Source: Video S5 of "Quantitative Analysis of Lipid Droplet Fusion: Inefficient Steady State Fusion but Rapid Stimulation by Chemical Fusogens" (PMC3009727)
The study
The authors use quantitative live microscopy of cultured fibroblasts and adipocytes to study how lipid droplets (neutral lipid stores bounded by a phospholipid monolayer) behave and interact, including whether neighbouring droplets merge, and test the effect of various pharmacological agents.

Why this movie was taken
It is part of the drug tests in 3T3-L1 adipocytes (a mouse cell line). The cell transiently expresses perilipin A-YFP, a marker of the lipid droplet surface; the droplet core is not labelled. It is treated with 200 µM propranolol, a beta-adrenergic receptor blocker. Untreated cells were filmed separately. One panel: a 3D rendering of confocal z-stacks, shown as dark signal on a white background. The printed clock runs from 0 to 29 min over 60 frames, about 30 s per frame (the caption says 1 frame per minute; the clock is used here). When the drug was added relative to 0 min is not stated. No scale bar is visible.

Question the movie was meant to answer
Do the number, size, shape, position or surface label of the lipid droplets change during propranolol treatment, and if so when, where and how?

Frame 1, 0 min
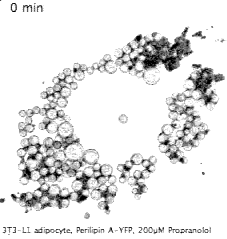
This 3T3-L1 adipocyte stores triglyceride in many separate droplets, each a neutral lipid core inside a phospholipid monolayer. Perilipin A coats that monolayer and normally restrains lipases until beta-adrenergic signalling, through PKA, phosphorylates it. Droplets can grow by local lipid synthesis, by lipid transfer between neighbours or by merging; a stable monolayer normally makes merging rare, even between droplets that touch.

Propranolol blocks beta receptors, but 200 µM is far above what that requires. In other work, such doses inhibit phosphatidate phosphatase, so phosphatidic acid can build up, and this cationic amphiphile can also enter membranes directly. The experiment therefore probably tests whether altered surface lipids destabilise the droplets.

At 0 min the cell is still multilocular. Perilipin outlines well over a hundred round droplets with unlabelled cores, mostly small and packed in touching clusters, so many have neighbours with which they could merge. A few larger ones border the droplet-poor centre, probably the nuclear region, where a single droplet sits alone. At the end of the cell with the densest label, perilipin forms almost solid patches, probably crowds of droplets too small to resolve, though membrane-bound or aggregated perilipin is possible. Because drug timing is unknown, this may not be an untreated baseline.

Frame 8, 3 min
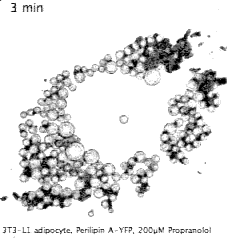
One pair of droplets merges almost at once, while nearly all the other monolayers hold through 3 min. Within the first half minute, two touching droplets on the inner edge of the far-flank cluster, below the smaller dense patch, are replaced by a single larger one between their former positions. Its size roughly fits their pooled volumes and it persists to 3 min, so fusion is the likeliest reading, though the first pair is seen in only one frame. This could be the rare background fusion of a crowded adipocyte or a first effect of propranolol; with drug timing unknown, the movie cannot separate these. The large droplets beside the droplet-poor centre and the lone droplet within it keep their size, and no other touching pair can be followed into one. Contact alone is therefore not enough to fuse most of these droplets.

Otherwise the packing changes. The merger leaves a gap beside the new droplet. Elsewhere neighbours shift by about a droplet width or less, mostly as groups, opening a small gap in the chain along the opposite flank. Cytoskeletal forces, cytoplasmic flow or slight cell-shape change could all do this. Perilipin signal looks denser between many touching droplets and in the solid patches, but droplets moving in depth, or the rendering itself, could produce that without new perilipin recruitment.

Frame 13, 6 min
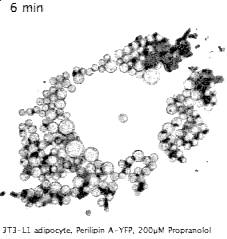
The droplet population stays essentially stable through 6 min, so about three more minutes in 200 µM propranolol bring no clear loss of monolayer integrity. The large droplets bordering the droplet-poor centre keep their size and separate perilipin rims, even where they touch small neighbours. The lone central droplet also persists at its original size. A few droplets in the flank cluster on the far side of the centre look slightly larger, but no neighbouring pair can be followed into one, so shifts in depth that bring their full width into view explain this as well as merging does.

The clusters keep their neighbours and move together by less than a small droplet's width, which suggests whole-cell drift or slow cytoplasmic movement more than independent droplet transport. Perilipin signal between packed droplets darkens and lightens without a lasting trend. That weakens any idea of progressive perilipin recruitment. If propranolol is already altering surface phospholipids, the change remains too small to show as fusion.

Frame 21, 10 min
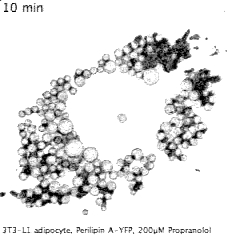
The droplets' monolayers are still holding at 10 min. Large droplets around the droplet-poor centre and the lone one inside it keep their size and separate perilipin rims, and no touching pair can be followed into one since the single early merger. If propranolol is going to cause widespread fusion, it has not yet done so among the resolvable droplets.

Droplet clusters instead shift slowly as groups. Relative to the lone droplet, those on the flank near the dense patches and in the chain opposite move inward by up to about a third of a small droplet's width, while the most crowded cluster does not. This makes pure whole-cell drift insufficient; slight local retraction or a cytoskeletal pull is likelier. A small perilipin-positive fragment beyond the dense end also moves inward and changes shape.

A pale core within an almost solid patch becomes clearer from about 8 min. It was already visible at 0 min and dimmed afterwards, so a change in depth or packing exposes an existing droplet more plausibly than tiny droplets enlarging or merging.

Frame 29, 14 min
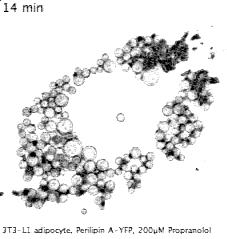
Droplet merging now becomes repeated: monolayers that held through the quiet minutes before 10 min are failing at separate sites. Just after 10 min, two touching medium droplets on the flank beside the droplet-poor centre become one larger droplet between their former positions, within about half a minute. Its size roughly fits their pooled volumes, and it persists to 14 min. Between 12 and 13 min, the two outermost small droplets in the short chain nearby also become one. A larger droplet replaces small neighbours in the opposite cluster at about the same time, a likelier merger than a certain one.

Such abrupt replacement argues against slow lipid transfer, in which one droplet shrinks as the other grows, as CIDE proteins drive in other adipocytes [PMC4755750]. Fusion reduces total surface, so denser perilipin on the chain's new droplet may reflect crowding of the coat. Propranolol probably alters surface lipids, perhaps through phosphatidic acid, making fusion easier, but this movie cannot show that. The largest droplets and the lone central one, which has no neighbour to fuse with, keep their size.

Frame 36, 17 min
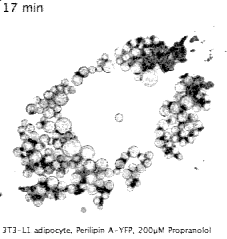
Droplet merging continues and now recurs across the cell, still as sudden pairwise events among small and medium droplets. Within about half a minute after 14 min, the new droplet at the outer end of the short chain merges again, this time with its next neighbour, giving a larger, perilipin-dense droplet that persists to 17 min. A fused droplet is therefore not resistant: its monolayer can fail again about two minutes later. Two touching small droplets at the upper edge of the flank cluster become one between 15 and 16 min, and around 16 min two neighbours in the chain leading toward the dense end are likewise replaced by one with denser label. A droplet beside the dense patch on the far flank also enlarges abruptly near 15 min. Larger droplets near 17 min in the most crowded cluster and the ring-like group beside it are probable mergers, but too recent to confirm.

Repeated dense coats on new droplets fit perilipin being crowded as two monolayers pool onto less surface. Lipolysis alone would shrink droplets without joining them. The largest droplets keep their size, so contact does not make fusion inevitable; local surface composition may decide which pairs fail.

The far-flank dense patch with the droplets touching it, and the perilipin-rich tip opposite, move inward by roughly half a small droplet's width, probably reflecting cell retraction, which could press droplets together.

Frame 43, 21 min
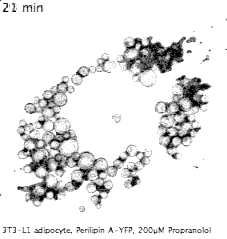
Merging has now reached the large droplets and is thinning the population across the cell. Between 19 and 20 min, a large droplet bordering the droplet-poor centre and the medium droplet touching it are replaced by one, lying between their former positions. Its diameter fits their pooled volumes, and it persists to 21 min. The earlier suggestion that the largest droplets resist fusion therefore needs limiting: some do so far, but size alone gives no protection.

In the flank cluster and the group opposite, fewer, larger droplets stand where small ones were packed, though crowding hides most individual pairings. Similar replacement is probable beside the dense patches, which otherwise remain unresolved. The lone droplet moves slightly without growing, which argues against general swelling or rapid lipid synthesis and fits growth that needs contact.

Progressive surface-lipid change probably keeps lowering the fusion barrier, while continued inward movement of the opposite cluster may help maintain contacts.

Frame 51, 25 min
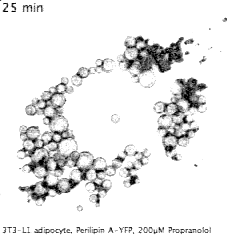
Contact-dependent merging continues across the cell and again involves a large droplet. Just after 24 min, one bordering the droplet-poor centre and the medium droplet on its outer side are abruptly replaced by a single larger droplet. Its diameter fits their pooled volumes, and it persists to 25 min. Around 22 min, two outer droplets of the same flank cluster also become one. A new medium-large droplet near the cluster's lower edge, and another in the opposite cluster near 25 min, are probable mergers, but crowding hides their partners.

The lone central droplet and a second isolated one outside the clusters do not grow, which further supports fusion over general swelling. Perilipin still surrounds the fused droplets, so losing the whole coat is not needed for merging. The newest large droplet's rim stays fairly pale, so dense label is not a consistent mark of fusion. Propranolol probably acts through the monolayer lipids, but the label cannot report them. The dense patches largely remain, still unresolved.

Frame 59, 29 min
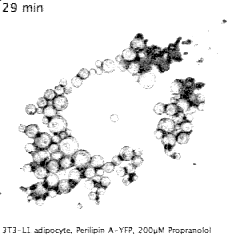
Merging is still under way as the record nears its end, with no sign of stopping. Between 25 and 26 min, a large droplet in the far-flank cluster enlarges as small neighbours touching it vanish, and two small outer droplets of the ring-like group become one. Near 27 min in the flank cluster, two touching medium droplets, possibly with a small one between them, are replaced within about half a minute by a large, perilipin-dense droplet that persists to 29 min. Within the next half minute, small droplets beside the large one bordering the droplet-poor centre also become one. Another pair merges at the edge of the dense patch at about 27 min. Between 28 and 29 min, two neighbours on the outer edge of the far-flank cluster probably merge into one with a dense rim.

Overall, the droplets become fewer and larger after 10 min through abrupt, scattered contact events. Neither the lone central droplet nor the isolated outer one grows, so general lipid synthesis or swelling cannot explain this. Perilipin still coats the fused droplets. Propranolol probably makes the monolayers fusion-prone by changing their lipids, perhaps through phosphatidic acid, but attributing the merging to the drug needs untreated cells.

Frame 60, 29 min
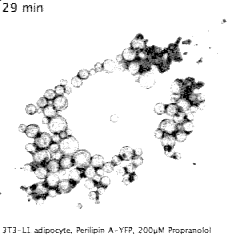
Merging continues into the last half minute. In the thin chain leading to the densely labelled end of the cell, two small droplets flanking its largest member's outer side are replaced by one slightly larger droplet between their former positions. Its diameter roughly fits their pooled volumes, but no later frame exists to confirm that it persists, so this is a probable merger. Their small neighbour in the chain remains separate, so failure is still confined to particular contacts.

In the far-flank cluster, the larger droplets shift by a fraction of their width and partly in different directions, while the lone central droplet stays put. This is local repacking more than whole-cell drift. Fusion of small droplets in the cluster's middle, where one droplet now stands out more clearly, could have freed space for it, but a change in depth fits too. Elsewhere droplet sizes and perilipin rims hold, and the dense patches stay unresolved.

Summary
This adipocyte stores neutral lipid in many separate droplets, each bounded by a phospholipid monolayer and coated with perilipin A. One touching pair in the far-flank cluster probably merges within the first half minute in 200 µM propranolol; from then to 10 min, droplets shift as groups but no further merger can be followed. Just after 10 min, two touching medium droplets abruptly become one. Further mergers follow at scattered sites: small and medium pairs from 12 to 17 min, including one fused droplet that merges again about two minutes later, then large droplets bordering the droplet-poor centre between 19 and 20 min and just after 24 min. Merging continues to about 27 min, with probable events up to the end. Where pairs can be followed, replacement takes about a minute or less and the product roughly fits their pooled volume. The cell ends with fewer, larger droplets, still perilipin-coated. The two isolated droplets do not grow, so contact-dependent fusion explains the change better than lipid synthesis or swelling. Propranolol probably makes the monolayers fusion-prone by altering their lipids, but these are not labelled. Some clusters also move inward, probably through slight cell retraction.

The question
Yes: droplet number falls and size rises, mostly after 10 min, mainly in the flank clusters and around the droplet-poor centre. A crude count of droplet outlines is nearly flat to 10 min and about 40% lower at the end, although fading label accounts for some of that fall. Comparing 6 min with 17, 25 and 29 min shows the change best; the individual mergers were followed between these frames. Droplets stay round and clusters shift modestly inward. Perilipin persists on fused droplets, and its denser label on some is not consistent. The movie clearly shows that droplets change, and shows how for the pairs that could be followed. It answers only partly for the crowded and densely labelled regions, where pairings are hidden. It cannot attribute the change to propranolol or give the true delay, because matched untreated adipocytes and drug timing are not shown. In another film of this study, 3T3-L1 droplets fuse within about 4 min of its clock under a different beta-blocker, SR 59230A, so the response is not unique to propranolol.

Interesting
1. Apart from one early pair, repeated fusion starts after a quiet period, then spreads to many sites. A surface lipid, perhaps phosphatidic acid, may have to build up to a threshold. The lag in repeated merging is clear, the cause a guess, and the early pair shows that single contacts can fail sooner. Film from drug addition at several doses with a phosphatidic acid sensor, and compare propranolol with a beta-blocker that spares phosphatidate phosphatase.

2. Some contacts resist: the large droplet beside the dense patch keeps about the same size to 29 min while touching neighbours. Its monolayer or coat may differ, or apparent contacts may be gaps. Moderately sure. Label the core and surface proteins, and resolve contacts by electron microscopy.

3. Perilipin fades unevenly. Signal over the whole cell falls by about a third from its peak near 3–4 min; the lone droplet's rim loses more than half, while the first large fused droplet keeps a strong rim. Isolated droplets may lose coat, or fusion may concentrate it; in the SR 59230A film perilipin becomes patchy and fades on one large droplet while staying strong on fused ones. Low confidence, since bleaching, depth and rendering could also cause this. Measure raw intensity per surface area with a bleaching control, and use photobleaching recovery to test perilipin exchange.

